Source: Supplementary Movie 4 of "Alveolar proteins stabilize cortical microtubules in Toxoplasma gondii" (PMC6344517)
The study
The authors use an auxin (IAA)-inducible degron to deplete GAPM1a, a membrane protein of the flattened vesicles (alveoli) beneath the parasite's plasma membrane, and test effects on the parasite's cytoskeleton, shape, motility, invasion and exit from host cells (egress).

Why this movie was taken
It is the control for the egress experiments. Human foreskin fibroblasts infected with parental (called wild-type) parasites, without a degron tag on GAPM1a, are treated with 500 µM zaprinast, a compound used to stimulate egress. Companion movies show the degron strain with and without IAA. Single panel, greyscale transmitted light (looks like phase contrast; not stated), no fluorescent marker, 37 °C. The printed clock runs from 0 to 162 s over 163 frames, about 1 s per frame. When zaprinast was added relative to 0 s is not stated. The bar is unlabelled; the matching figure gives 10 µm.

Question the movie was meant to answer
How do parental parasites and their host cells behave over time after zaprinast treatment?

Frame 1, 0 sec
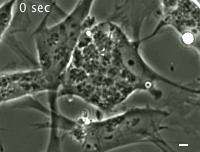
The central fibroblast is packed with *Toxoplasma* tachyzoites that still appear to be inside it. The parasites divide within a parasitophorous vacuole, a membrane compartment that shields them from host cytoplasm, and daughters that stay joined at their rear ends form rosettes. Dark, petalled clusters along the cell's left flank fit that arrangement; elsewhere they crowd together, so I cannot count vacuoles. The host nucleus, a smooth oval with a dark nucleolus, lies to one side, probably displaced by the load. The cell remains spread, with a continuous edge, and no parasites are clearly streaming out. Several neighbours also look infected.

In other work, zaprinast inhibits parasite phosphodiesterases, raising cGMP and activating protein kinase G. Calcium then rises, micronemes release adhesins and the pore-forming protein PLP1, and actomyosin motors anchored in the inner membrane complex drive gliding. Together these break the vacuole and host membranes. GAPM proteins sit in that same complex and are thought to connect it to the underlying microtubules.

These parental parasites keep untagged GAPM1a, so they set the normal timing and vigour of egress. Signalling may already have begun, since the time of drug addition is unknown and this contrast cannot report cGMP or calcium.

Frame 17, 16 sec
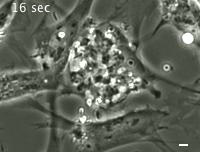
The parasites' vacuoles and their hosts are now opening, and egress begins. For about 8 s the central cell hardly changes; scattered parasites turn phase-bright by 11 s, more by 13 s, and roughly half the load by 16 s, while several dark rosettes persist. The brightening most likely reports loss of the dense material around the parasites as membranes leak. In the companion movie of GAPM1a-depleted parasites, vacuoles also turn bright while keeping their places, so brightening need not mean movement, although tilting may add to it here.

The host is failing at the same time: its bright margin fades and its nucleus loses its clear outline, though the nucleolus remains. PLP1 is a likely cause: elsewhere, parasites immobilised with cytochalasin still permeabilise the vacuole after zaprinast, but PLP1 mutants do not (PMC6294395). No pores are resolved here. Most central parasites still lie within the old cell footprint.

The left neighbour breaks down almost together with it, and a slender dark parasite appears outside nearby. Near-synchrony in separate cells suits a shared drug stimulus better than local spread. At the lower neighbour's edge, where some bodies were phase-bright from the start, another brightens at 6 s, so it may have responded earlier. A floating body drifts at over 2 µm/s and almost stops by about 15 s, so the medium was still settling, perhaps after drug addition.

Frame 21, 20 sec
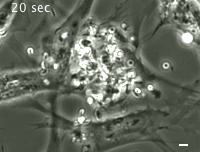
The parasites are now starting to cross the failing host's edge. At the central cell's lower-right corner, slender dark bodies emerge by 18 to 19 s, and at 20 s two phase-bright, rounded profiles lie near there. Beside the left neighbour, a slender parasite outside at 19 s is followed by a bright ring almost in the same place a second later. A rigid tachyzoite probably looks dark when flat and bright when it tips on end, so these single parasites suit twisting and upright turning better than swelling. The brightening of whole vacuoles is a separate matter and still fits leaking membranes.

Inside, elongated, curved bodies shift from second to second and dark clusters keep loosening: phase-bright material now covers most of the central cell, yet most of the load stays within the footprint. Crowding and host remnants may hold it back. In other work, apical adhesins and inner-membrane-complex motors power such movement. Bright elongated shapes now appear in the infected process at left, possibly a later-responding vacuole.

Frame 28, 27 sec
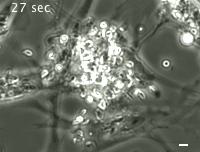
Egress continues inside the central cell, where the parasites are separating faster than they leave. Dark clusters that persisted to 22 s have largely given way to rings and short curved bodies by 24 s, fitting tachyzoites freed from rosettes and turning on end. A focus change at 24 s exaggerates this: the host's own nucleolus switches from dark to bright at that moment without moving. Most parasites still lie within the footprint.

Leaving is uneven. A small round body travels from the upper-right edge, covering about 13 µm in 7 s, but it keeps one heading, stays round, and follows the direction in which a floating body drifted in the first 10 s. It is probably debris or a loose parasite carried by the medium, not a glider. The parasite outside the left neighbour goes from a ring to a pointed spindle with little displacement, supporting tilting rather than swelling.

Parasites in the infected process at left and the upper-right neighbour now also show separate bright profiles, so activation is probably spreading through later-responding vacuoles under the same drug exposure.

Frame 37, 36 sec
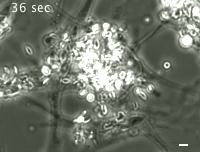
Egress is now spreading outward through neighbouring cells. In the infected process at left, slender bright parasites begin to project past the upper edge at about 30 s, and several stand clear by 36 s, which strengthens the earlier reading of a later response. In the lower neighbour, curved and ring-like profiles replace the former dark streaks, so its parasites are probably activated too, although the focus change at 24 s accounts for much of the lost darkness. Different calcium timing or vacuole maturity could explain the lag.

In the central cell, the load grows brighter but stays largely in place, while parasites leave singly around its rim; one elongated body creeps beyond the lower edge at roughly 1 µm/s. Movement is not always travel: the parasite outside the left neighbour pivots with little displacement, perhaps because its adhesion is poor.

A defocused body crosses the lower-left space at about 4–5 µm/s, heading the same way as the small traveller at upper right. It stays round throughout, as expected of something floating, so flow in the medium probably carries both.

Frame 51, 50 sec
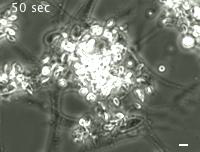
At least one freed parasite now glides convincingly. The spindle outside the left neighbour only pivots until about 38 s, then runs along its long axis toward the upper-left infected cell. It covers roughly 20–25 µm by 50 s, about 2 µm/s, in the gliding range reported elsewhere. Floating bodies nearby drift on a different heading, so flow is an unlikely cause. My earlier suggestion that its adhesion was poor now looks wrong; its apical adhesins and inner-membrane-complex motors probably just engaged late.

Activation continues in the surrounding cells. Parasites splay from both sides of the infected process at left, separate bright bodies bulge from the upper-left cell, and the lower neighbour's dark curved profiles turn bright by 48–50 s.

The central load still mostly stays put. A grey gap opens near its top from about 41 s as parasites shift apart, perhaps exposing host remnant, while those at its rim creep only a few micrometres. Losing the vacuole's order is evidently faster than leaving the debris.

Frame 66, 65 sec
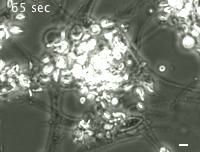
The parasites are now working their way out of the outer cells as individuals, while most of the central load still moves without dispersing. From the upper-left cell, a spindle moves several micrometres clear by about 58 s and then nearly stops, and another tip protrudes beside it by 65 s. This suggests brief bursts of gliding with pauses, although passive release is possible.

Beside the infected process at left, a faint ring seen at 52 s becomes a slender spindle by 65 s with little displacement. Near the lower right of the central cell, one parasite does the reverse and back: it rounds into a bright disc for several seconds, then appears elongated again. Such reversibility favours upright turning over swelling.

Parasites also move back over the central gap, narrowing it, so it was not a stable clearing. Host debris, crowding or poor footing probably makes motor activity inefficient at producing travel; ongoing calcium signalling is likely but unseen.

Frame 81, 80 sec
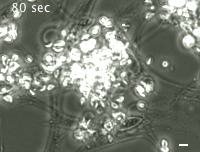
Upright turning now shows clearly in a freed parasite away from the crowd. It appears just beyond the central cell's right edge by 68 s, probably from that edge, then stays within a few micrometres while changing from crescent to spindle to bright disc (78 s) and back to spindle (80 s). In other work, tachyzoites twirl upright while attached at the rear end, so its motor is probably running without producing travel. Repeated shape reversal makes swelling unlikely, though loose tumbling is possible.

Others do travel. Parasites spread about 15 µm beyond the upper-right neighbour's left edge, and separate bodies now occupy the gap between the infected process at left and the central cell, though I cannot assign each a source.

At the central cell's lower right, several parasites gather into a compact, haloed cluster by 75 s instead of scattering. Host membrane or a shared residual body may hold them. Most of the central load likewise keeps rearranging in place, so activation continues well after host breakdown, without prompt dispersal.

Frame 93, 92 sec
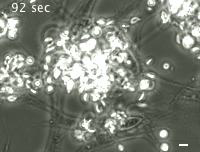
The parasites now show the two outcomes of motility side by side: turning in place and travelling. The free parasite right of the central cell alternates between spindle and disc about every 4 s at one spot, while a round body beside it hardly changes. Another, next to the infected process at left, repeatedly tilts too. Such regular cycling favours motor-driven twirling on an attached rear end over loose tumbling, although the sampling could hide faster turns.

Other parasites glide. One leaves the upper-right neighbour toward the central cell, creeping at first, then reaching about 2 µm/s by 88 to 92 s. Another leaves the lower neighbour on a different heading at roughly 1 µm/s, so common flow is an unlikely explanation for both.

The haloed cluster I thought was being held together opens from about 86 s into separate spindles beside a rounded outline, perhaps remnant membrane, so any tether was temporary. The central cell's left flank likewise loosens into single parasites along its rim, while the core remains crowded.

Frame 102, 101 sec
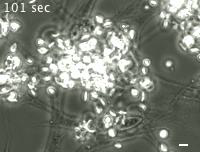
Parasites are now travelling between the ruined host cells. In the upper-left cell, a compact clump splays by 94 s and one tachyzoite pulls away, covering about 15 µm toward the infected process at left by 101 s. At roughly 2 µm/s, while changing from spindle to crescent to oval, it probably rotates as it glides. The glider from the upper-right neighbour slows and stops by 98 s at the central cell's edge, where it rounds up. It probably tips on end or meets debris; nothing shows it invading.

The lower neighbour's two clusters behave differently. The one beside the lens-shaped outline separates from about 96 s into spindles and round profiles, whereas the other keeps a star shape it has held for about 25 s and stays joined at its centre. In intact vacuoles, tachyzoites are connected by their rear ends to a residual body (PMC6372287), which may be the link. Activation and release are therefore separable.

Around the central cell, upper-left flank parasites move outward by several micrometres and the right-hand parasite keeps cycling in place, but the crowded core persists.

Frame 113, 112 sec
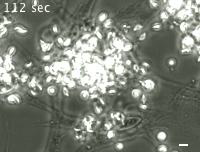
The parasites continue to leave in short bursts, with travel giving way to turning upright. A tachyzoite from the upper-right neighbour's edge moves about 10 µm toward the central cell between 103 and 108 s, roughly 2 µm/s, then holds its place, still short of that cell. The glider from the upper-left cell also stalls beside the infected process at left: it goes from spindle to bright disc by 105 s and back to an oval by 112 s. Losing forward grip while the rear stays attached probably turns gliding into twirling, although obstruction could also stop them.

Separation is not one-way. At the upper-left cell, two crossed bodies come clear and end as a curved, elongated profile, perhaps still overlapping. On the central cell's upper-left flank, one parasite moves several micrometres outward, but others regroup into a ragged clump by 110 s, perhaps by collision or shared debris.

The lower neighbour's star loses its radial form without dispersing, and the central core remains crowded.

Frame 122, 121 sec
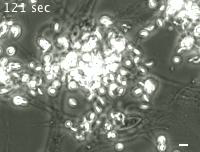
The parasites in a dense clump on the central cell's left flank now break free almost together. The clump frays into roughly parallel slender bodies by 114 to 116 s, then into separate spindles and discs by 120 to 121 s. Aligned tachyzoites suggest sliding past one another before dispersing, perhaps once a tether or overlying host remnant gave way. The ragged clump just above keeps changing outline but does not open, and the core stays crowded.

A spindle below this flank barely moves until 116 s, then covers about 12 µm outward by 121 s, fastest near 3 µm/s, and rounds up: the same wait, burst and tilt as before. A parasite beside the upper-left cell alternates between disc and oval with little displacement, probably twirling.

The lower neighbour's former star now loosens too, with a spindle and then a ring projecting from its edge, so any residual-body tether was probably temporary. Near the upper-right neighbour, several parasites converge rather than disperse, so headings remain undirected.

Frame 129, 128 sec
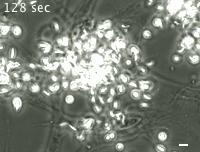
The parasites are still motile about two minutes into the movie, though for many the movement is turning rather than travel. The one that had moved out below the left flank becomes a disc by 123 s and stays there to 128 s, so its burst ended upright. Beside the upper-left cell, another goes from disc to spindle, disc and back to spindle in about 5 s, and the one at the lower neighbour's edge switches between ring and spindle similarly. These repeated reversals at fixed spots support rear-anchored twirling.

Travel continues along the central cell's lower edge. A compact group creeps outward, then resolves by 127 to 128 s into separate spindles roughly 12 µm away, pointing toward the lower neighbour. The ragged upper-left clump, which had not opened, now fans into a few roughly parallel slender bodies without dispersing. They are probably sliding apart while still held by a tether or debris. Near the upper-right neighbour, one parasite appears to move back toward others, and the core stays crowded, so motor activity still yields little net dispersal.

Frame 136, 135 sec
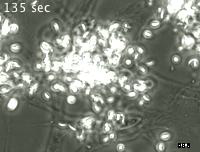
The parasites remain motile, but most are turning on the spot or regrouping instead of leaving. The upper-left clump that had just fanned out closes into a bright disc by 130 s and ends as an oval, with other bodies strung below it. The fanning was therefore not the start of release; these parasites are probably still tethered or caught in debris.

Along the central cell's lower edge, the emerged spindles do not keep travelling together. Two converge and others become discs, while the foremost probably reaches the lower neighbour's cluster, roughly 12 µm away. Beside the right edge, one compound profile resolves into separate parasites, so some pairs are still parting.

Near the upper-left cell, a parasite alternates between spindle and disc every few seconds while shifting about 7 µm, so turning need not mean complete anchoring. Two by the upper-right neighbour tilt in place. Other round bodies barely change, perhaps upright or inactive. The core stays crowded and too bright to resolve individuals.

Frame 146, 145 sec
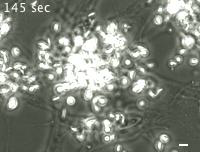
The parasites still glide in bursts more than two minutes in, but inward trips offset outward ones, so their motility spreads them little. One free beside the upper-right neighbour tips from disc to spindle and covers about 15 µm between 138 and 142 s, at over 3 µm/s. It then joins others at the central cell's right edge in a compact arc. Another leaves the lower neighbour's left edge, swings round and moves about 12 µm toward the central cell by 142 s, then stops. Their headings differ, so shared flow is unlikely.

Outward movement continues too: a spindle clears the central cell's upper edge, and two at the lower right advance roughly 10 µm, joined as a V. To the right, an arched profile opens into a V at 137 s and appears to separate by 140 s, probably two parasites parting from one joined end.

The ragged upper-left clump loosens again, but the core stays crowded. The unchanging round body just inside the right edge sits where the host's nucleolus lay before breakdown, so it is probably a remnant of the host nucleus rather than an inactive parasite.

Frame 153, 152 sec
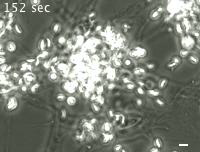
The parasites in the ragged upper-left clump finally leave the central cell. Slender bodies fan apart by 146 to 147 s, then one crescent glides toward the infected process at left, apparently covering about 15 µm by 150 s at 3 to 4 µm/s, and a spindle follows on a similar path more slowly. Two remain at the top as separate, nearly parallel spindles. Whatever held them, probably tangled debris or residual-body tethers, therefore only delayed release; I read the earlier reclosing as a firmer hold than it was.

At the lower right, a compact group breaks into individuals from 146 s, and the joined V parts by 147 s. Its members and neighbours end on different headings, which suits motor-driven separation better than flow.

Beside the upper-left cell, one parasite cycles from ring to spindle and back, probably twirling. Grey gaps and separate outlines appear in the core, suggesting it is loosening too, although a focus change could contribute.

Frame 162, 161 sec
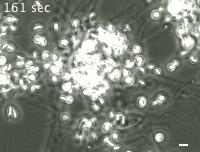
The parasites are still motile as the movie ends, but their trips keep bringing them together as well as apart, so the crowd spreads little. A crescent beside the upper-left cell glides about 20 µm toward the central cell between 154 and 160 s, near 3 to 4 µm/s, then slows. A spindle at the right moves inward at about 2 µm/s. Below the central cell's lower right, separated parasites rejoin as two compact pairs, perhaps by collision, while the pair below the infected process at left opens into a V.

Two free parasites, beside the upper-right and lower neighbours, flip between spindle and disc every 1 to 2 s in place, probably twirling. The core's grey gaps mostly close again, so I overread its loosening.

Overall, activation and host breakdown appeared within seconds of each other, whereas dispersal was slow and incomplete. Motor activity evidently outlasts egress, without visible invasion; untreated parasites would be needed to attribute this to zaprinast.

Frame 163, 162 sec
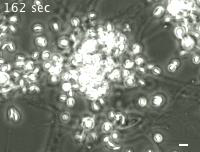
The parasites end the movie still turning and sliding against one another, with no new burst of egress or net dispersal in this last second. The free one beside the upper-right neighbour flips from disc to spindle while shifting only a few micrometres, as expected if it is still twirling, so its motor is probably active to the end.

Paired parasites change fastest, and in both directions. At the central cell's lower left, one joined profile resolves into an oval and a disc, whereas two bodies farther right merge into one bright disc. The V below the infected process at left closes again into overlapping bodies, so I should not have taken its opening as a sign of parting. Such rapid changes probably reflect tilting and overlap as much as true attachment or release, which also weakens my reading that the lower-right parasites had rejoined.

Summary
*Toxoplasma* tachyzoites multiply in vacuoles inside fibroblasts. Elsewhere, zaprinast is known to act partly through protein kinase G to raise parasite calcium (PMC4850295), leading to microneme secretion (including PLP1) and actomyosin gliding powered from the inner membrane complex. None of these steps is visible here.

At 0 s the central host is spread and packed, with rosettes along its flank. Little changes until about 8 s. Parasites turn phase-bright from 11 s, about half the load by 16 s and most by the early twenties, while rosettes loosen and the host's margin and nucleus lose definition. This brightening probably reports leaking vacuole and host membranes more than movement. The left neighbour fails almost simultaneously. Parasites in other infected cells follow: the left process projects parasites by 30–36 s, and the lower neighbour's dark profiles turn bright by about 50 s; its star-shaped cluster, in a region with some bright bodies from the start, is still joined at 101 s.

Freed parasites then glide in bursts, roughly 1–4 µm/s, pause, and often turn between spindle and disc in place. Trips go inward as well as outward, so at 162 s single parasites surround the central cell but its core is still crowded.

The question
The parental parasites' hosts began to lose integrity 11–16 s into the movie, first in the central and left cells (0 versus 16 and 36 s). Release spread through neighbouring cells over the next half minute or more. Parasites stayed motile to 162 s, but dispersal was incomplete: bright area 40–50 µm from the central cell's middle, which includes neighbours' parasites, rose about threefold from 20 to 128 s, then levelled off.

The movie answers the question clearly for the visible sequence, and only partly overall. The delay after zaprinast is unknown because the time of addition is not given, although drift that dies away over the first 15 s hints that liquid had just been disturbed. Without untreated cells, it cannot attribute egress to the drug. The bright, crowded core prevents counting escaped parasites, and one field gives no measure of variability. It says nothing by itself about GAPM1a loss; in the companion movie with IAA, vacuoles also brighten but the parasites stay in place, so the useful contrast is separation and travel, not brightening.

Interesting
1. Release is fast but dispersal is slow. Inward trips, host debris or poor footing may trap motile parasites. I am confident of the crowding, less so of its cause. Track fluorescent parasites in 3D on different substrates, with labelled host membrane.

2. Freed parasites switch repeatedly between spindle and disc, sometimes every 1–4 s at one spot, and some gliders end their runs this way. One beside the central cell cycled about every 4 s from 77 to 98 s, mostly swinging in the same rotational sense. This could be twirling on an attached rear end, a known gliding mode (PMC3906025). I am sure they tilt and fairly sure it is motor-driven, less sure it is twirling rather than back-and-forth pendulum gliding (PMC11631758). Use faster imaging with an apical marker, and compare parasites lacking motor activity.

3. Response times differ between cells, and the lower neighbour's star-shaped cluster lost its form by 112 s and loosened by 121 s. The lag may reflect calcium timing or vacuole maturity, and the joining a residual-body tether. The lag is fairly secure, although brightness is an indirect sign of membrane leakage and a focus change at 24 s affects it; the tether is a guess. Combine a calcium indicator with vacuole-membrane, host-cytosol and residual-body markers, scoring vacuoles by parasite number.

